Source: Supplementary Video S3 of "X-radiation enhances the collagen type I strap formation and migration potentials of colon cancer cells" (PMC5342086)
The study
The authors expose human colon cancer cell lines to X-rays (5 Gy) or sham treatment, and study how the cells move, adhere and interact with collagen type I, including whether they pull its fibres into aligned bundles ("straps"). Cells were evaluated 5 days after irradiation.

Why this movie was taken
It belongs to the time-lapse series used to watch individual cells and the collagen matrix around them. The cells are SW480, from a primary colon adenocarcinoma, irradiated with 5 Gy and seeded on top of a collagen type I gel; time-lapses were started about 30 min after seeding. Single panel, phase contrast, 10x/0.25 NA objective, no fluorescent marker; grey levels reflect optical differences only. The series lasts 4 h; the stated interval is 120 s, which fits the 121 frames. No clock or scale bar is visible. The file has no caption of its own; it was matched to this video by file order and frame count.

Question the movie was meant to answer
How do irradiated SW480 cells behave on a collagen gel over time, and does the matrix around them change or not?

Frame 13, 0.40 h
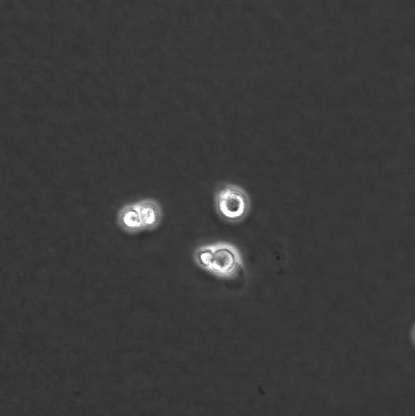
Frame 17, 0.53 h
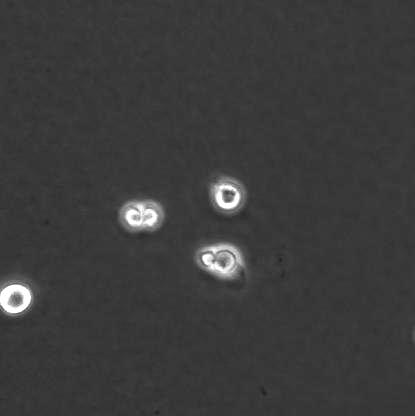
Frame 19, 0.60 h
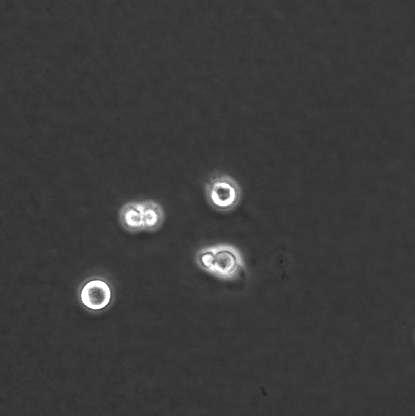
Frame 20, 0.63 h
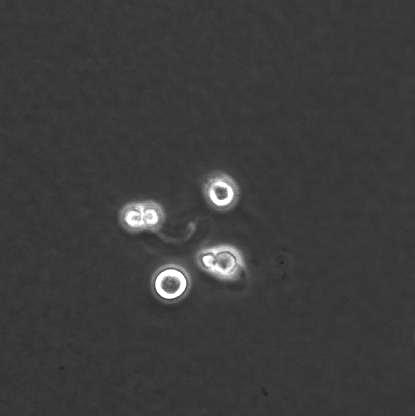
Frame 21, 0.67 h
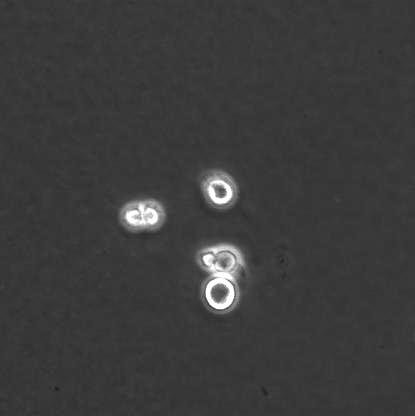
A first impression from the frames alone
Abrupt rear release reveals directional, long-range elastic strain in the collagen. Seen: between consecutive frames the spread cell loses both extensions, jumps toward its old front and rounds up. The gel texture, the doublet and distant specks move outward along the cell's long axis, with little displacement across it at a distance. The doublet and a far speck move in opposite directions, so stage drift alone cannot explain this. Established: fibrous collagen transmits the force of a contractile dipole further along its axis than a linear isotropic gel would. Inference: this acts as a natural ablation experiment in one 5 Gy cell. It shows stored traction without any visible strap, so strap formation and force generation are separable here.

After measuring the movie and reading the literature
Cell lets go and stretched collagen springs back
When one irradiated colon cancer cell suddenly lost its grip, the collagen around it sprang outward along the cell's long axis across most of the field, which suggests that the cell had been holding the gel under tension.

What could not be tested comes first: there is no sham movie at a 2-min interval, no inhibitor, no beads and no gel thickness. Nothing here shows a radiation effect, and the contractile origin is inferred.

A spread SW480 cell lies on collagen with a lamella to the upper left and a tail to the lower right. Between frames 12 and 13 it loses its grip, rounds up and jumps 22 px toward its old front. In the same interval the gel in front moves up-left and the gel behind moves down-right, about 5 px on-axis and near zero across it. This is the largest non-uniform step of 120 pairs, a 2.84% expansion against at most 0.16% in random pairs. Opposed motion rules out stage movement. Over the previous 22 min the gel had crept toward the cell group.

The best reading is that the cell held the collagen stretched and it sprang back when adhesions failed: one event, one cell. In Video S4 (5 Gy HCT116) the 12 largest sudden gel steps are all expansions, about 8 of them with a visibly retracting edge of the large cell (judged by eye). Sham cells cannot be judged.

The stronger claims need trimming. A two-lobed field alone does not prove fibrous mechanics, since a linear gel gives one too. Distance is the better clue: displacement is flat from about 80 to 220 px (exponent -0.24), and the same method recovers imposed exponents of 0, 1 and 2 as -0.02, 0.99 and 1.84. Three S4 events decay weakly as well, though the largest is nearly isotropic. Gel depth and boundaries leave the cause open. Two smaller SW480 steps (0.34-0.38%) had no visible release, and the doublet moved more than the gel near it. Force and straps are not shown to be separable, because the departing cell uncovers a persistent dark streak on about its axis. The streak may be bundled collagen, cell residue or a degradation track.

The source paper cites this video for collagen degradation and reports no recoil in the text, figures 1-3 or supplement. The mechanism is known: slingshot migration describes matrix stretch, rear adhesion failure, recoil and rapid translocation, with a similar mode in 1 mg/ml collagen. Near-uniform, far-reaching collagen displacement is also published. What remains is a measurable new case. The useful follow-up is to count releases in sham and 5 Gy cells at 2-min intervals, and to ask whether the track is collagen lost or collagen aligned.

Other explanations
1. Stage drift: rejected, <2%. Opposite blocks move oppositely; neighbouring pairs are near-uniform.

2. Focus or magnification jump: <3%. It would be isotropic; principal strains are 2.5% and 0.3%.

3. Ordinary linear elastic recoil of a force dipole: not excluded as the source of the directionality (about 40%). Established theory gives a two-lobed field there too. Against: n = 2 fits poorly (R2 0.40 against 0.86) and a measured n = 2 field would have been recognised (1.84). A finite surface dipole reached only R2 0.62-0.67 with its length at the 200 px bound. Special boundaries could still flatten it.

4. Push by a passing floating cell: <3%. It enters at 0.53 h, after the event (supplied frames).

5. Collagen degradation, the paper's label for this video: cannot by itself make a one-frame outward step; local proteolysis as the trigger, about 10%.

6. Background jumps without a release: pair 91-92 deviates by 1.2 px, mainly one-sided shear, expansion 0.38%. An out-of-field event is a guess. These are far smaller than 2.84%, but they mean that small steps cannot be assigned to a cell.

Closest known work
Nearest, PMC6414652 (opened by keyword passages): cells stretch fibres, trailing adhesions fail, the matrix recoils and the cell jumps forward; a phenotypically similar mode is reported in 1.0 mg/ml type I collagen. Same: stagnation, inward pull, abrupt recoil, forward translocation, remnants left behind. Different: NIH3T3 and other mesenchymal cells, embedded and labelled; here an irradiated colon carcinoma cell on top of a gel. Left as new: the cell type and setting, and the measured far-field shape of a spontaneous release.

PMC6478854 (opened by keyword passages): deformation fields around myofibroblasts on collagen, phase contrast with surface beads; after LPA the extra displacement was nearly uniform over 100-1000 um. Same: weak decay. Different: induced contraction, not release.

PMC3316584 (not opened; abstract): elastic strain energy around invading cancer cells.
PMC5635002 (not opened; abstract): irreversible collagen remodelling by traction, relevant to the streak.

The two searches on irradiated cells returned no report of such recoil.

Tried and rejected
Drift, focus and floating-cell explanations: see rivals. A linear surface-dipole fit hit its length bound, so no material constant can be given. The first wide-search correlation gave no output and was rerun another way. S1 and S2 were too coarse to interpret. Directionality as a general rule was rejected: the largest S4 event is nearly isotropic (mean 4.5 px, two-lobed part 1.0 px). 'No visible strap' was rejected as evidence of separability. The idea that the flat decay is a fitting artefact was tested with imposed fields and rejected for this movie's geometry, with one noise realisation per exponent.

